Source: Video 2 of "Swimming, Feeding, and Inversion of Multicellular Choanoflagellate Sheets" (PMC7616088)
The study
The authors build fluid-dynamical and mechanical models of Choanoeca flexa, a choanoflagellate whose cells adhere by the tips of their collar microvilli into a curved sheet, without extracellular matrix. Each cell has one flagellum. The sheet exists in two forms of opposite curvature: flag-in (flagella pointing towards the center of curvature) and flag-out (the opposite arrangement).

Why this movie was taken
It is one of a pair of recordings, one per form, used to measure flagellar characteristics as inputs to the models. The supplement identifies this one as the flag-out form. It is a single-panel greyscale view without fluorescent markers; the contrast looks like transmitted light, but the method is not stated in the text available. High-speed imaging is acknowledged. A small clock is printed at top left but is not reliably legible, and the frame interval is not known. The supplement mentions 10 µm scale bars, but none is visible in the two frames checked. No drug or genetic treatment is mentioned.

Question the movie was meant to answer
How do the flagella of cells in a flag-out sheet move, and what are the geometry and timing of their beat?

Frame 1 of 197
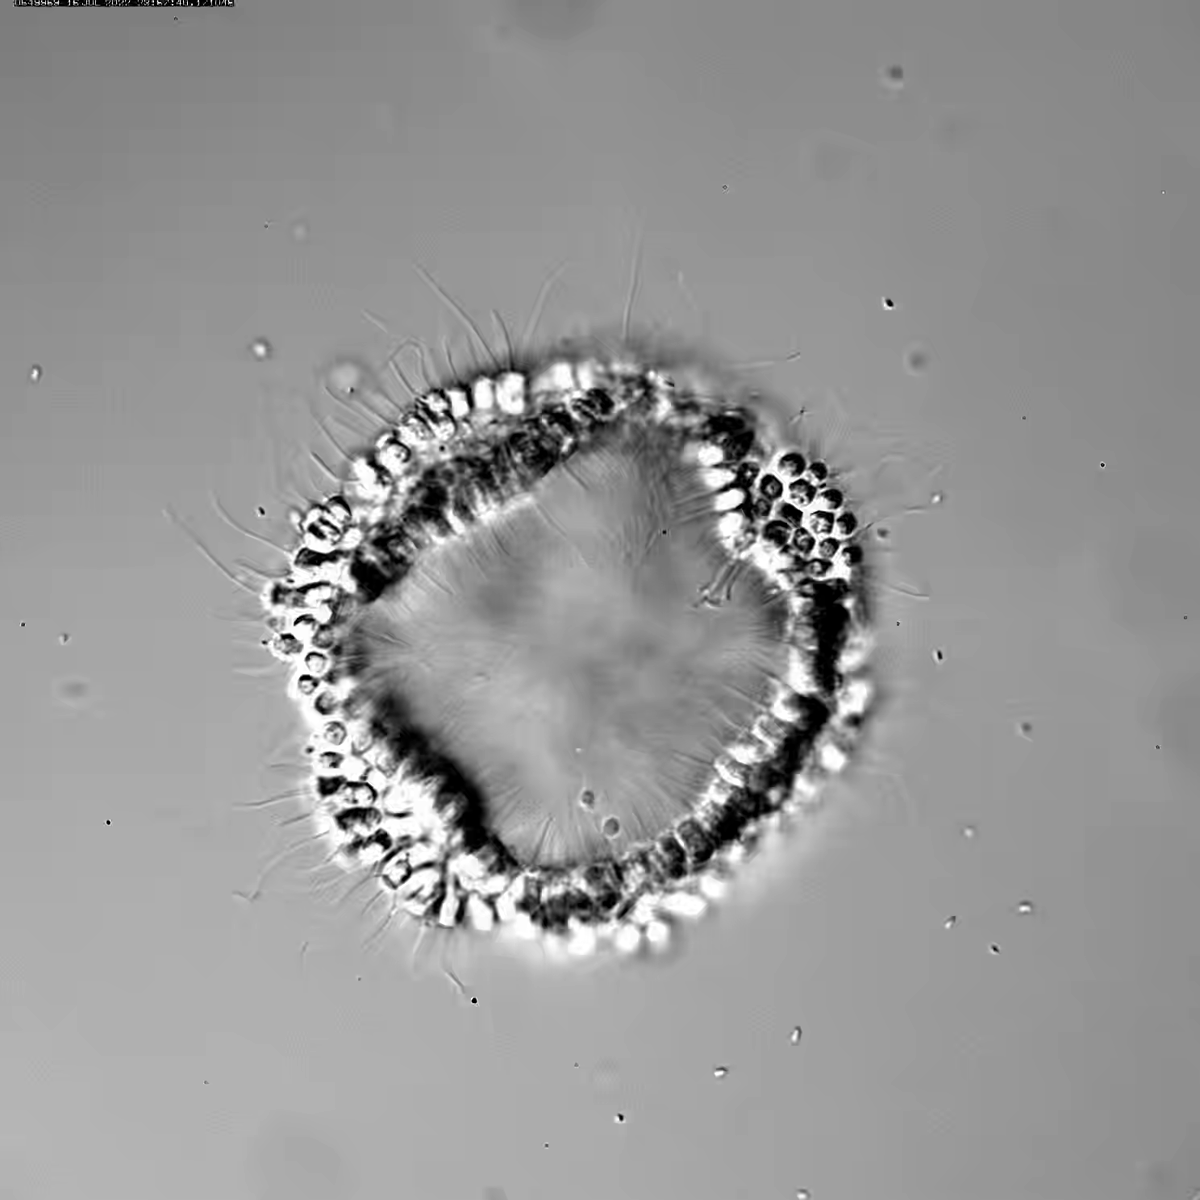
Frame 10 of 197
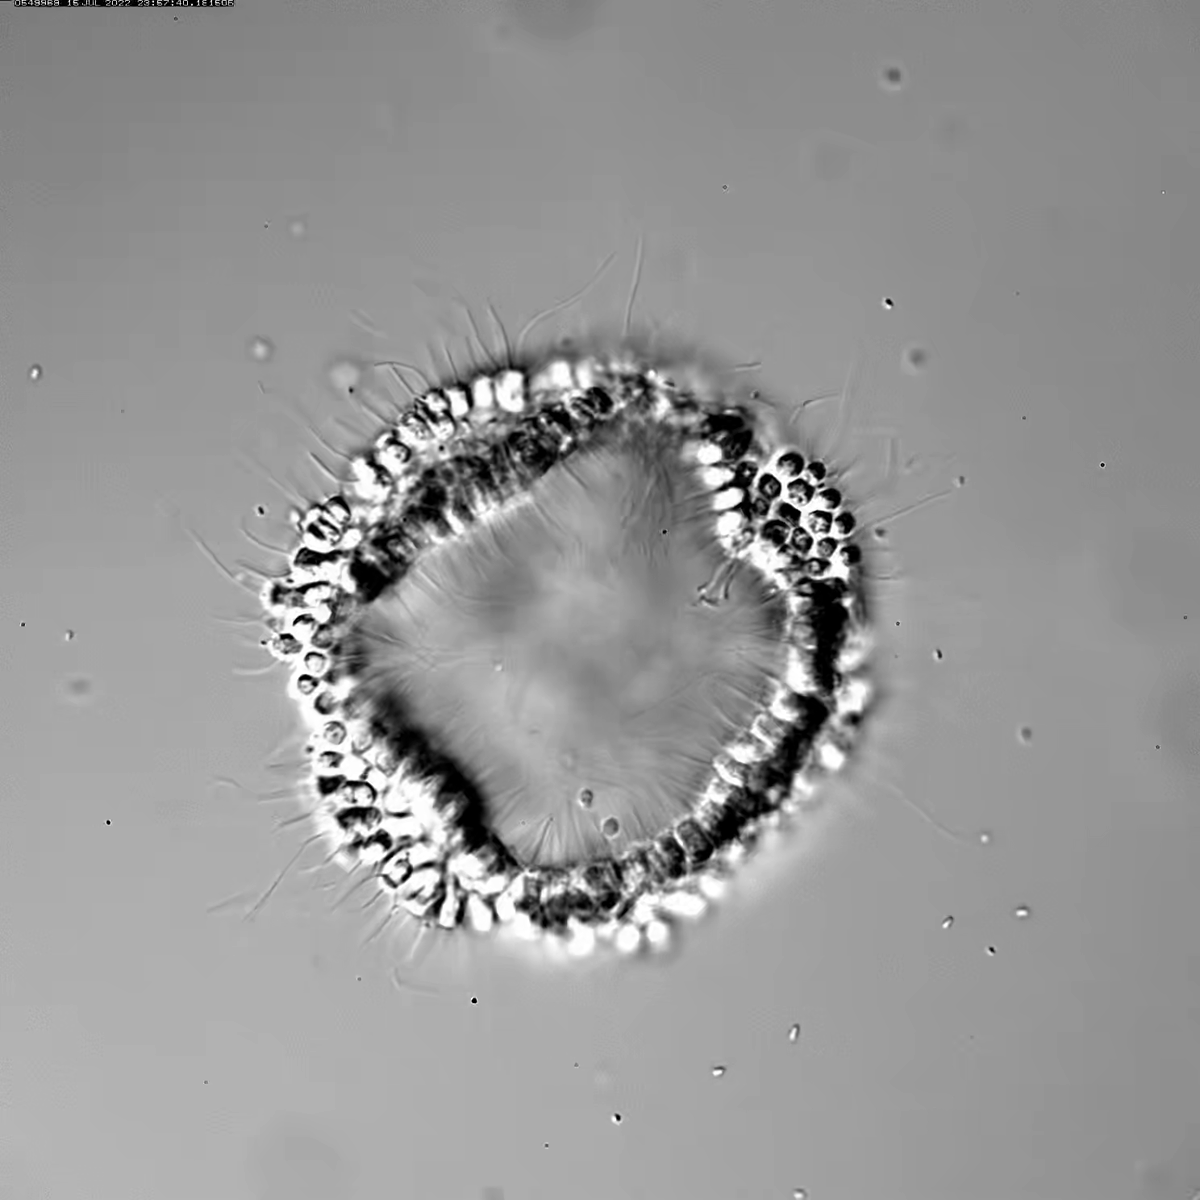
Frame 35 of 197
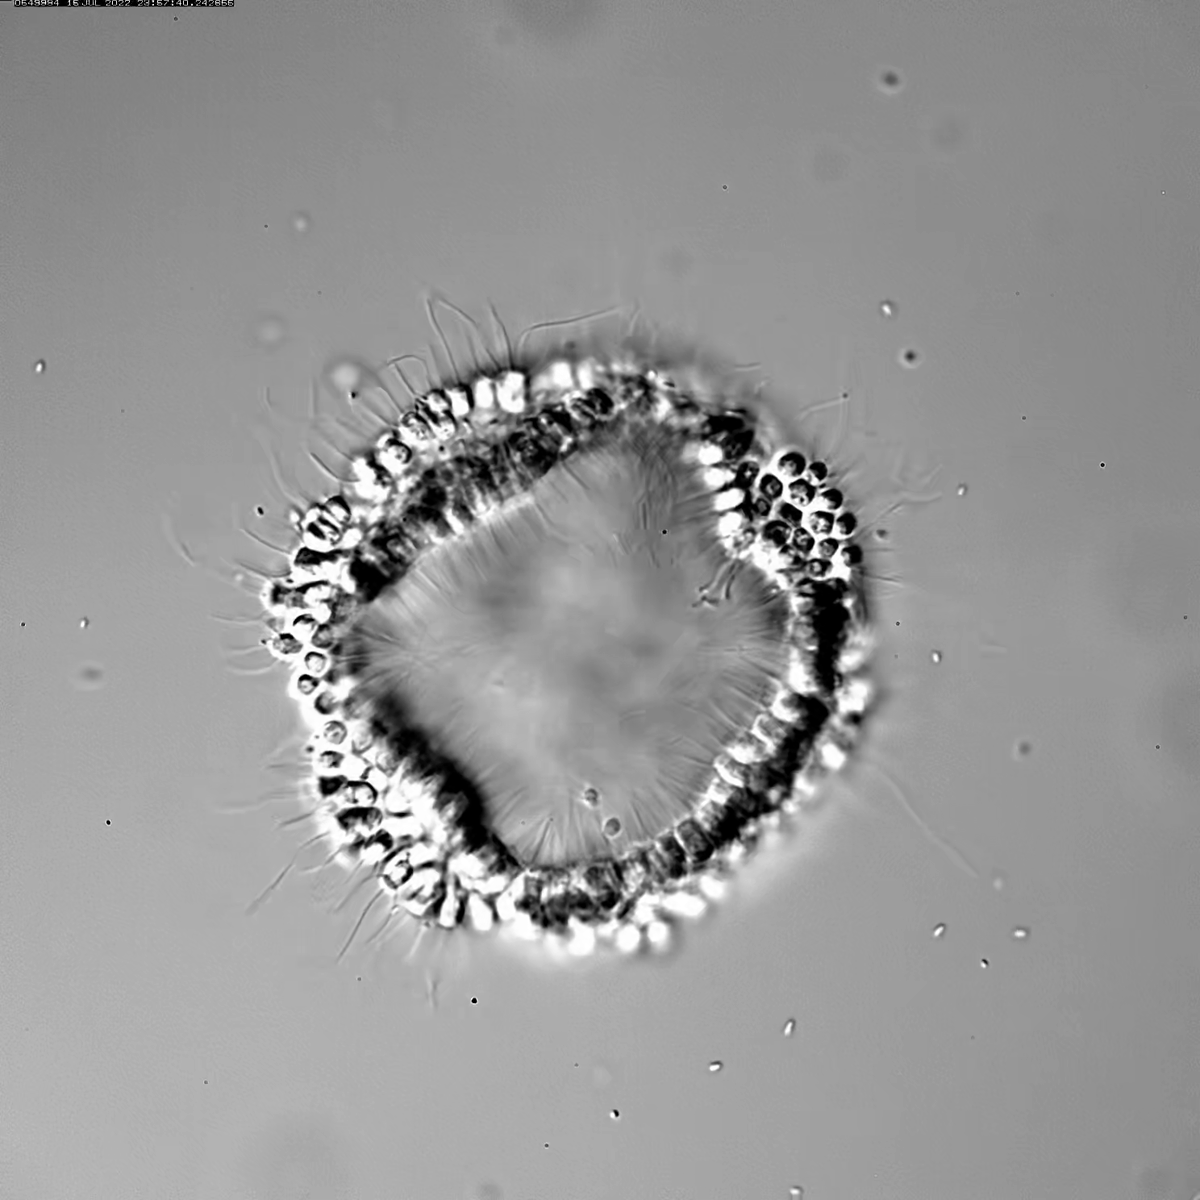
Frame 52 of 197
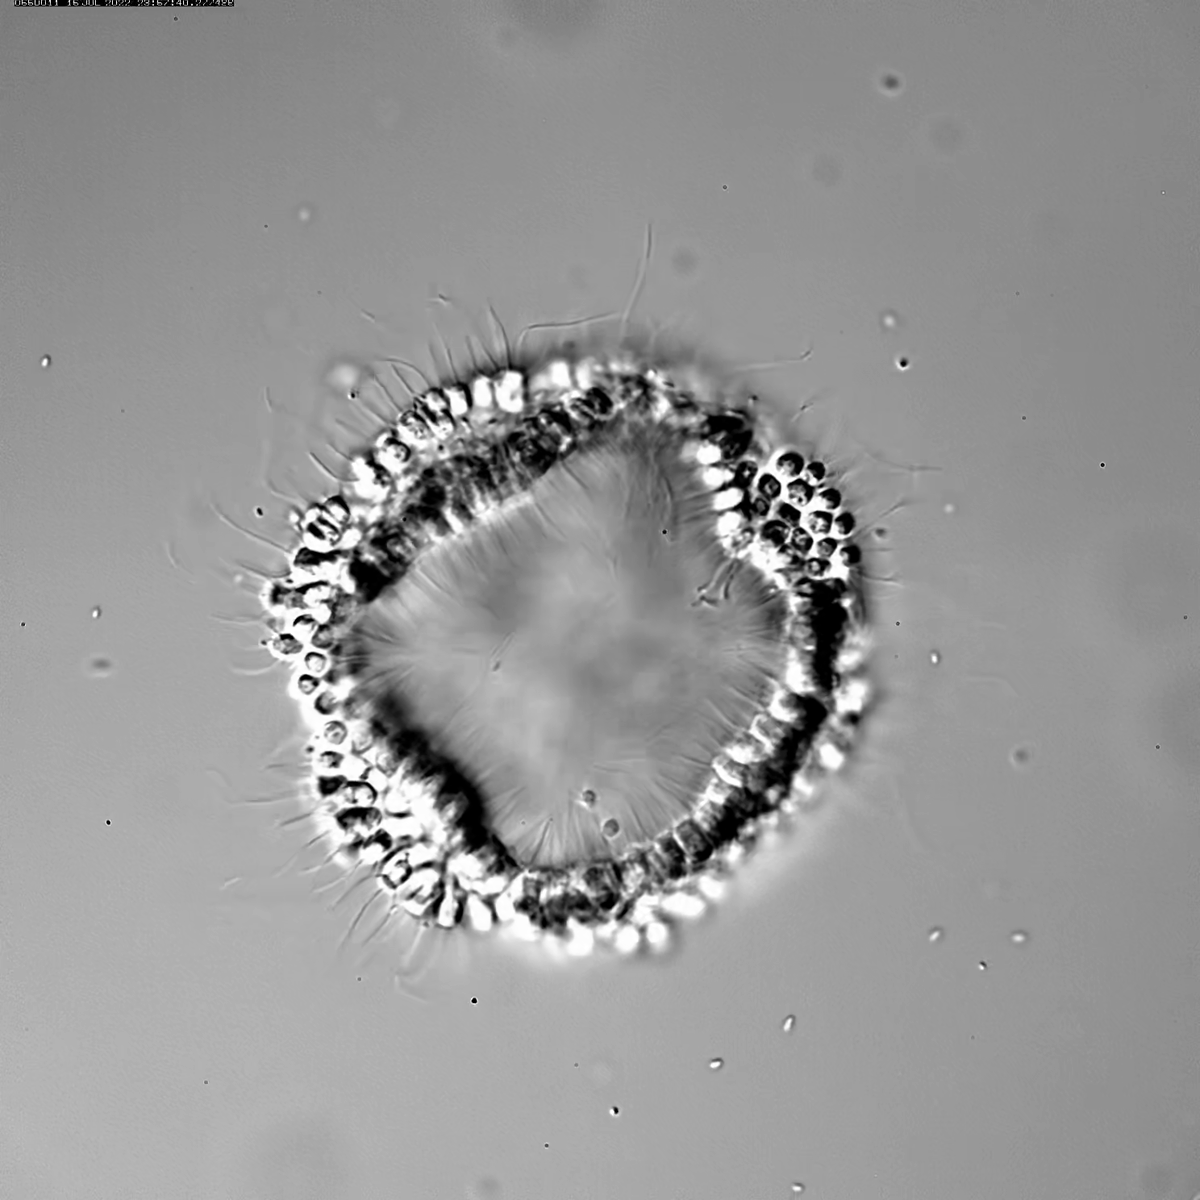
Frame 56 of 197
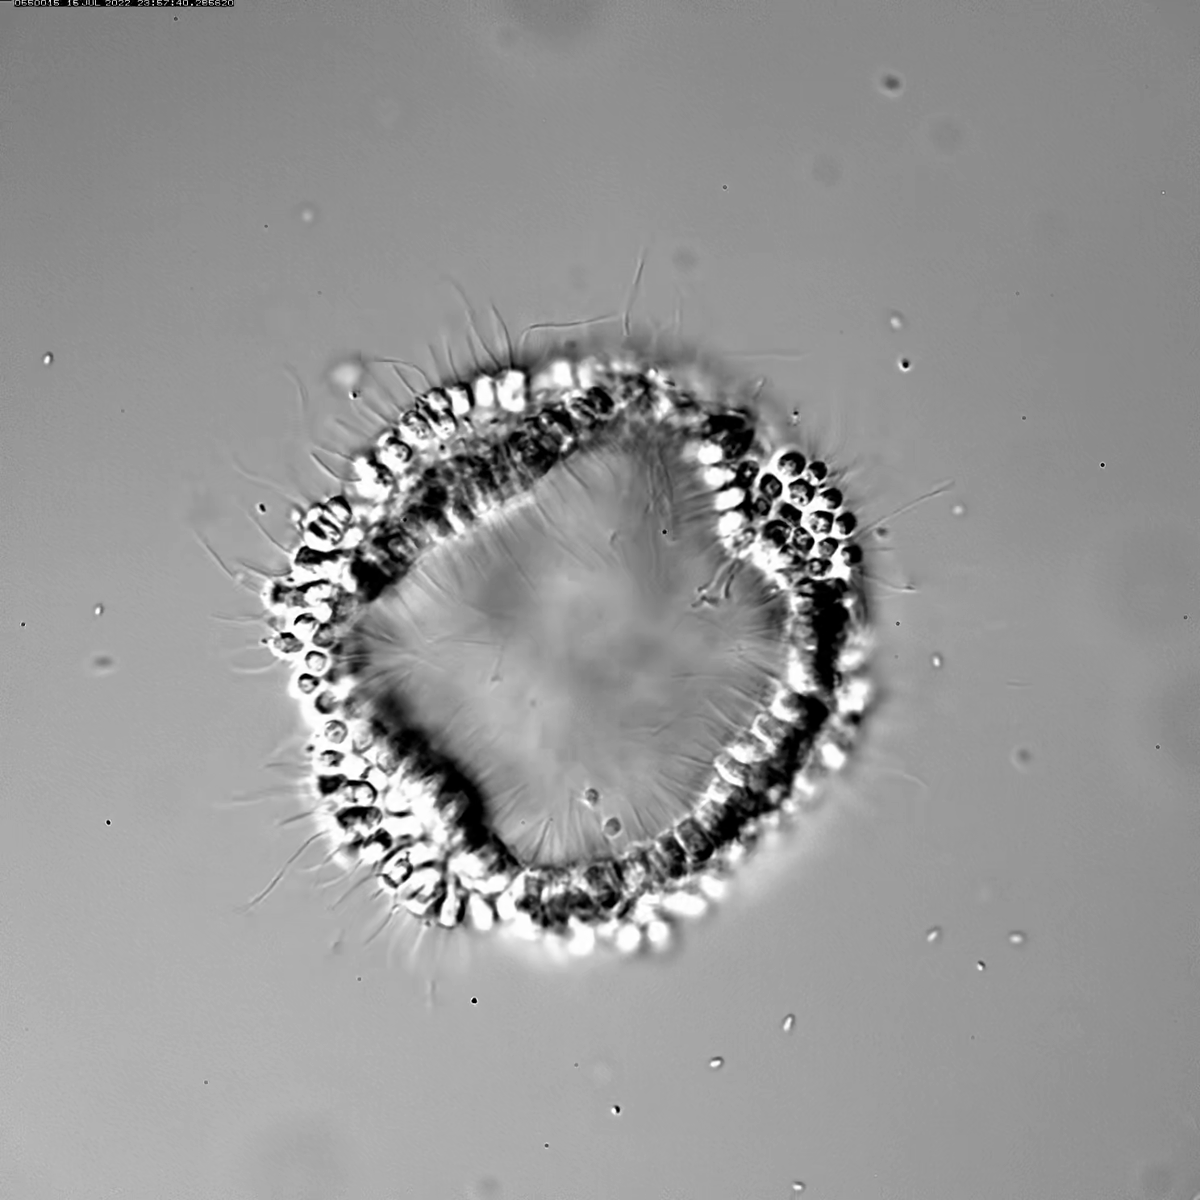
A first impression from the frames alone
Collar-like fringe lines the cavity while beating flagella project from the outer rim, which does not fit one simple flag-out layer. Seen: fine, steady striations line nearly the whole cavity wall, and longer moving filaments extend beyond them into the cavity. Long beating flagella also project from much of the outer rim, where no comparable collar fringe is obvious. Established: each choanoflagellate cell has one flagellum, surrounded by its collar at the same pole, so a single flag-out layer should have both outside. Inference: the colony may be folded or double-layered, may contain cells of opposite polarity, or may be only partly inverted. The inner fringe could also belong to a part of the sheet at another depth. Whichever holds, the effective curvature and pumping direction may not be those of a uniform flag-out sheet.

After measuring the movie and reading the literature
"Flag-out" choanoflagellate colony also faces inward
The one colony filmed as the example of flagella pointing outward also carries a collar-like fringe and waving filaments on the side facing its central cavity, so it is probably a folded or half-inverted double-walled cup rather than one simple outward-facing sheet.

What was not tested comes first: cell polarity was not measured cell by cell, and the single movie-based test of where the cavity filaments attach, the direction of their waves, was inconclusive even in its outer control. Everything concerns one colony, one focal plane and 0.40 s.

Choanoflagellates carry flagellum and collar at the same end, so a flag-out sheet should be bare on its concave side. The paper's own reference colony is: one row of cells, outward flagella, no cavity fringe, the rest of the sheet face-on in the centre.

Video 2 differs. Steady fine lines reach 3 per 100 px in 23 of 24 cavity-wall segments and in 10 of 24 outer ones. Where the outer rim is sharp the counts overlap, though the outer lines there look like single flagella, about one per cell. At right, lines fan from pillar-shaped cells as collars do. Filaments wave beyond the fringe. Two rows of bodies are seen by eye in about 14 of 24 sectors; the rest are unclear, single or bridging. At one site, 315-345 degrees, inner pillars, face-on cells and outer cells adjoin, as at a fold. Outside, four of five regions beat at 35-52 Hz, in line with the published 43 Hz; one is slow.

The simplest inferred cause is one normally polarised sheet folded into a double-walled cup, by a turned-out rim or a dent: about 60%. Depth overlap in a tilted single layer (17%) fits the sectors without two rows but not the nearly complete cavity fringe. Two sheets back to back (15%) cannot be excluded. Filopodia, artefact and mixed polarity are unlikely.

Video 1, the flag-in colony, lacks the two-row ring (0 of 1); there is no second flag-out film.

The paper prints a still of this colony in Fig. S1b without comment, models flag-out as a single dome, and mentions intermediates with a ring of inflection points. So a mixed-curvature shape is a known kind; what is left as new is that the flag-out example appears to be one. The 2019 inversion paper could not be read and may show such rims.

A side lead: cavity motion peaks at 15-25 Hz in 6 of 6 regions after jitter removal, with 97% of tiles in a cavity box below 28 Hz against 10% in Video 1 under matched filtering. Filaments overlap and compression is strong, so slower beating of confined flagella is not shown, and its cause is untested. A labelled through-focus stack and a longer film would decide both questions.

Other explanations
1. Two sheets or a fused aggregate back to back: same picture in most sectors; the bridging patch at 315-345 degrees speaks mildly against it, but no seam or free edge was traced; about 0.15.
2. One flag-out layer seen obliquely, second row and fringe from another depth: tilt is real (face-on patch, several rows at left) and fits the roughly 10 of 24 sectors without two clear rows; it does not readily put a fringe on 23 of 24 cavity segments; about 0.17.
3. Basal filopodia of flag-out cells: would give steady lines without changing polarity, but not an inner cell row; Fig. 1c shows no such fringe; about 0.05.
4. DIC edge or compression artefact as main cause: unlikely, since lines persist in the median after registration and point away from the wall all round; compression does degrade cavity motion; about 0.02.
5. Mixed cell polarity within one layer: no positive evidence; about 0.01.

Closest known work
Nearest opened: PMC7616088 (source, main text and all figures). Same: sheets inverting through shapes of mixed curvature, and this colony's still. Left as new: that the colony used as the flag-out example itself shows a cavity-side fringe and two rows.
PMC9754125 (opened in passages, Nguyen et al. 2022): flow-induced C. flexa inversion, half-spheres and almost complete spheres, closed inverted colonies; scored by outward flagella; no double wall or inner collars in the passages read.
PMC10770216 (opened in passages): inversion triggers; no folded state in the passages read.
PMC13366479 (opened in passages): C. flexa cells can aggregate after salinity change, so rival 1 is possible.
PMC5062935 (not opened, abstract opening only): inversion of bowl-shaped Pleodorina sheets.
Brunet et al. 2019 (Science) and its movies were not found by the search and not read; turned-out rims may be shown there, so novelty is uncertain.

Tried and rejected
Viterbi tracking of single flagella failed its positive control (8-13 Hz on outer flagella visibly near 40 Hz); discarded.
Wave-direction test: 67% of inner and 66% of outer columns outward at 30-60 px, 48-63% elsewhere; too weak to show where flagella attach.
First Video 1 frequency comparison used a high-pass set in frames, which cut lower frequencies in that faster film; replaced by a matched run, which agreed (39.6 Hz). My earlier report wrongly called its time base a wrong guess; the time base was right.
The 33-58 Hz band profile by distance was dominated near the inner wall by colony jitter (24.7 Hz peak) and not used.
Exact duplicate frames: none. Drift and jitter, about 2 px: registered and regressed out; jitter explained 6-12% of variance in five cavity ROIs, 20% in the wall-fringe ROI, 3-6% outside.
Automated face-on cell diameters (16-49 px) scattered; not used.

